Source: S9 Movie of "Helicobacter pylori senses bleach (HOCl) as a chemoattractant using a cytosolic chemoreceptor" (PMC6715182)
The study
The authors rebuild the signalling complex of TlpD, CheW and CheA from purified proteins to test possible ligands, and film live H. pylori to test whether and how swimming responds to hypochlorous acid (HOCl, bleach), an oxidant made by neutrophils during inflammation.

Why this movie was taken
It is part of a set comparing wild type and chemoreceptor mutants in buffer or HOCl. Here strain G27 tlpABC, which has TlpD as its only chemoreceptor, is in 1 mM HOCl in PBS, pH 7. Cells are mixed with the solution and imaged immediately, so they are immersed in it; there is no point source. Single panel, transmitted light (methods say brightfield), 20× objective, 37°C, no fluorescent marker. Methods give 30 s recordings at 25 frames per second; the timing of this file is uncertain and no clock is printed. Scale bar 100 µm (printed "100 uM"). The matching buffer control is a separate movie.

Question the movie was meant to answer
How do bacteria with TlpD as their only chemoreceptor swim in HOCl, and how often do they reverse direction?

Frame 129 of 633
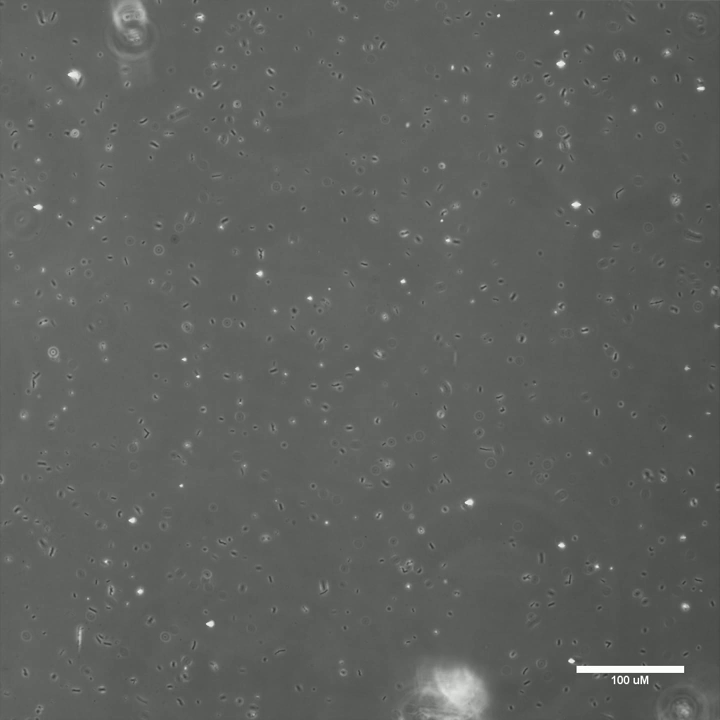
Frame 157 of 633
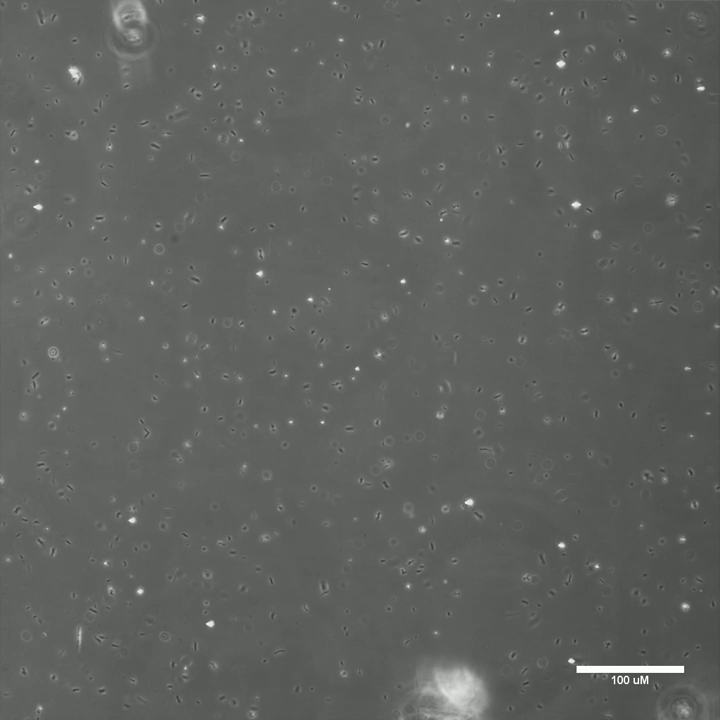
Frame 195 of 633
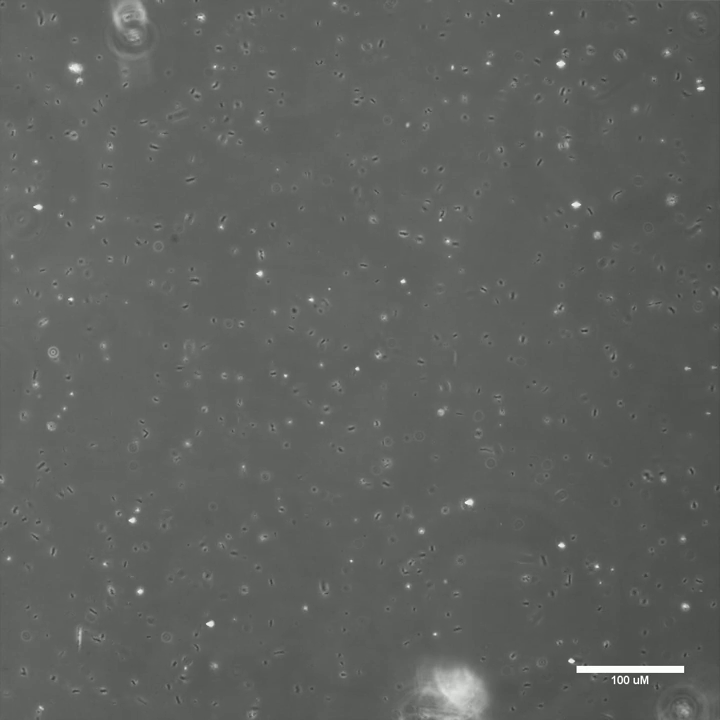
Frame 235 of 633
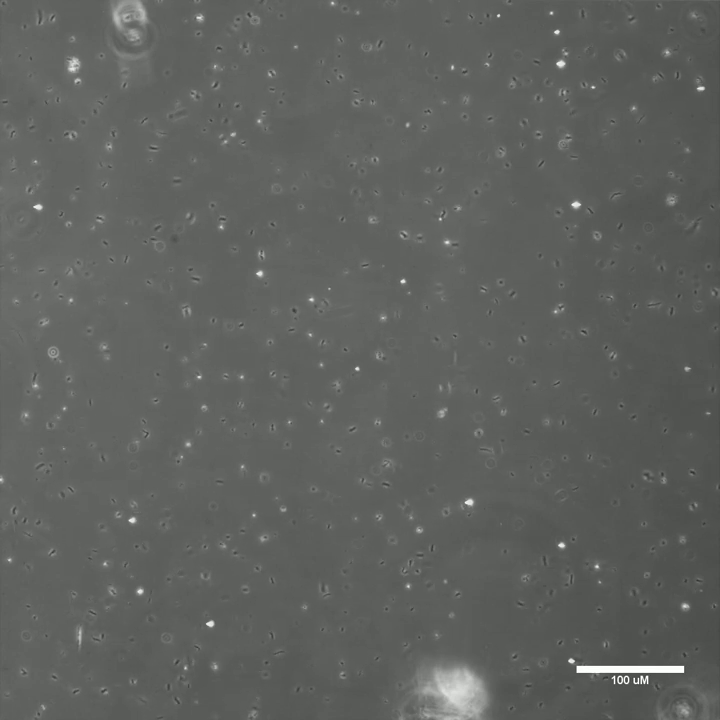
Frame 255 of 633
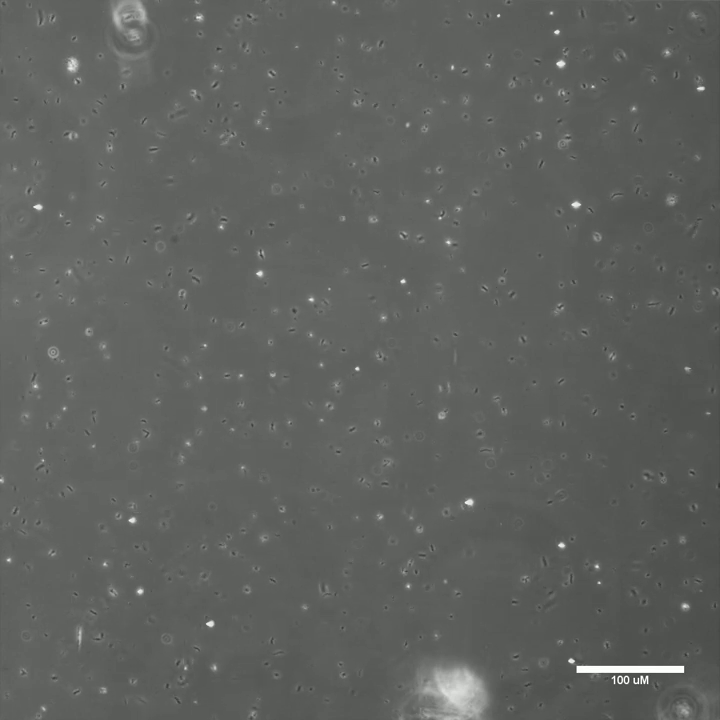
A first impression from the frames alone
A slow swimmer keeps about 8-9 µm/s through a broad turn and may end beside a resident rod. Seen: a horizontal rod moves left from about frame 129 to 257, blurs, and a faint oblique body then appears progressively higher (frames 271-333). By frames 344-375 extra rods lie beside a resident rod that was alone at the start. By eye from the sheets, the first leg is about 8-9 µm/s at 25 fps and the second is similar. The notes treated the slow cell and the rods gathering at the resident as separate events. Inference: this may be one low-thrust cell that swam about 9 s without reversing and then settled beside another cell. A pace this steady would not fit progressive oxidative failure and points to a stable slow state. The link through the blurred stretch is uncertain.

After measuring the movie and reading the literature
Slow steady bacterium reverses and speeds up
One stomach bacterium in dilute bleach swam slowly and steadily for about 17 seconds, passed a resting neighbour instead of settling beside it, then reversed and swam about three times faster; slow swimmers also occur without bleach, although the very longest slow runs were commoner in this movie than in its buffer control.

The first reader suspected that a slow rod and a later faint body were one cell, steady in speed, ending beside a resident rod. For this one cell, the tracking supports the first part and overturns the ending.

What could not be tested comes first. Flagella are invisible, so whether the cell swam forwards or backwards is unknown; a curvature test meant to decide it failed its own cheA calibration. There is one movie per condition, so an effect of HOCl cannot be established. The passage beside the resident rods (about frames 325-361) was followed by eye.

What is seen: the rod drifts out of focus, becomes two bright bands, turns and continues with no break at 0.08 s sampling, and an automatic tracker carries it from frame 1 to 317. Speed averages 8.9 ± 1.7 µm/s (one-second bins 6-14) without decay. It was already swimming this way in the first frame, so the run lasts about 17 s. It passes the resident rather than stopping, slows to about 5-6 µm/s, then reverses near frame 429 and swims back at 26-28 µm/s. It was neither failing nor weak in both directions.

Is it a bleach effect? Slow steady runs of 3 s or more are no more frequent here than in buffer (22 in 1696 s against 15 in 1454 s, p=0.52), and cheA cells, which lack chemotactic signalling, have them too (30 in 2658 s, 17 in 1411 s). Against this, very long slow runs of 8 s or more are 8 here against 1 in buffer (p=0.044) and 3 in cheA with HOCl (p=0.029), though not different from cheA in buffer (3; p=0.37). The p values are uncorrected. HOCl may therefore lengthen runs, as expected from the lower reversal rate the paper reports, but slow swimming itself needs neither HOCl nor CheA.

Is slow-then-fast reversal general? Not shown. Only 1 of 6 slow runs with a tracked partner here, and 2 of 13 in buffer, joined a leg more than twice as fast, and such automatic pairs include identity swaps. One buffer case looked convincing by eye.

Unequal speeds in the two directions are known: 1.5 ± 0.4, pusher faster (PMC7834020), and speeds in any sample are broad (PMC10058440). What is left is one tlpABC cell with a long slow run and a ratio of about 3; surface drag may contribute. The source paper plots mean speed and reversal rates (Fig 5, S7 Fig, S2 Table) and attraction counts (Fig 6), not speed within a cell. A modest caution remains: a track average can hide two speeds.

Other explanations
1. Two cells joined across the blur: about 5%. Against: unbroken at 257-317 in one automatic track. For: 325-361 is followed by eye only.
2. Settling beside the resident: excluded for this cell; it passes twice.
3. Progressive oxidative failure: about 2%. Against: no decay, then a tripling of speed. For: slowing to about 5-6 µm/s just before reversal.
4. Drift or compression artefact: about 2%. Drift is small. Keyframe refreshes at 129, 257, 385, 513 sharpen faint objects, one beside the turn, but motion continues on both sides.
5. HOCl creates or prolongs slow runs: about 20%. For: 8 vs 1 runs >=8 s. Against: no difference at >=3 s (p=0.52) or >=5 s (13 vs 6, p=0.25), WT HOCl vs buffer 1 vs 1 at >=8 s, cheA buffer not different. Replicate movies are needed and not available.
6. Permanently weak motor in both directions: under 5%; it later swims at 26-28 µm/s.
7. Surface drag differing between the legs: about 25% as a contributor; the fast leg is strongly defocused and depth cannot be measured here.

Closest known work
Nearest: PMC7834020 (opened in passages). Speeds alternate at each reversal, fast/slow 1.5±0.4 (n=250), 1.6±0.5 near surfaces (n=116), pusher faster; about 19% of cells did not reverse while watched; 14 of 20 cells given urea swam only as pushers. Same: speed change at reversal, single-direction swimmers. Left as new: one tlpABC cell in HOCl with a slow run of about 17 s and a ratio of about 3.
PMC10058440 (opened in passages): very broad speed distributions from size, shape and flagellar number; ChePep mutants with sustained reverse swimming. Same: ordinary source of slow swimmers. Differs: review, no HOCl.
PMC11634455 (opened in passages): review of run and backward-run swimming; no such long slow run in the passages read.
PMC6715182: source paper, opened.

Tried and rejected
Handedness to tell pusher from puller: failed its cheA calibration; paired fast/slow turns had opposite signs in only 0.49-0.57 of pairs where numbers allow (cheA buffer has 2 pairs).
Slow run to fast partner as a general pattern: tracker partners >2x faster are 1 of 6 (S9), 2 of 13 (S8), 5 of 18 (S3), 1 of 14 (S1), 2 of 7 (cheA HOCl), 1 of 4 (cheA buffer), and partners slower than the slow run are 4, 7, 8, 10, 5 and 3. So no general claim is made. The cheA HOCl case inspected looked like an identity swap, so these ratios are unreliable either way, as are the median ratios 1.3-1.8.
Tracker reversal rates (0.17/s S9, 0.36/s S8) agree in direction with the paper but are much lower, as sampling and criteria differ.
Positive control: the tracker found the reported cell itself over 1-317 and again over 383-463, but broke near the residents. First body-axis script failed, redone in a check. Slow-run counts include fragments and possibly passive objects.

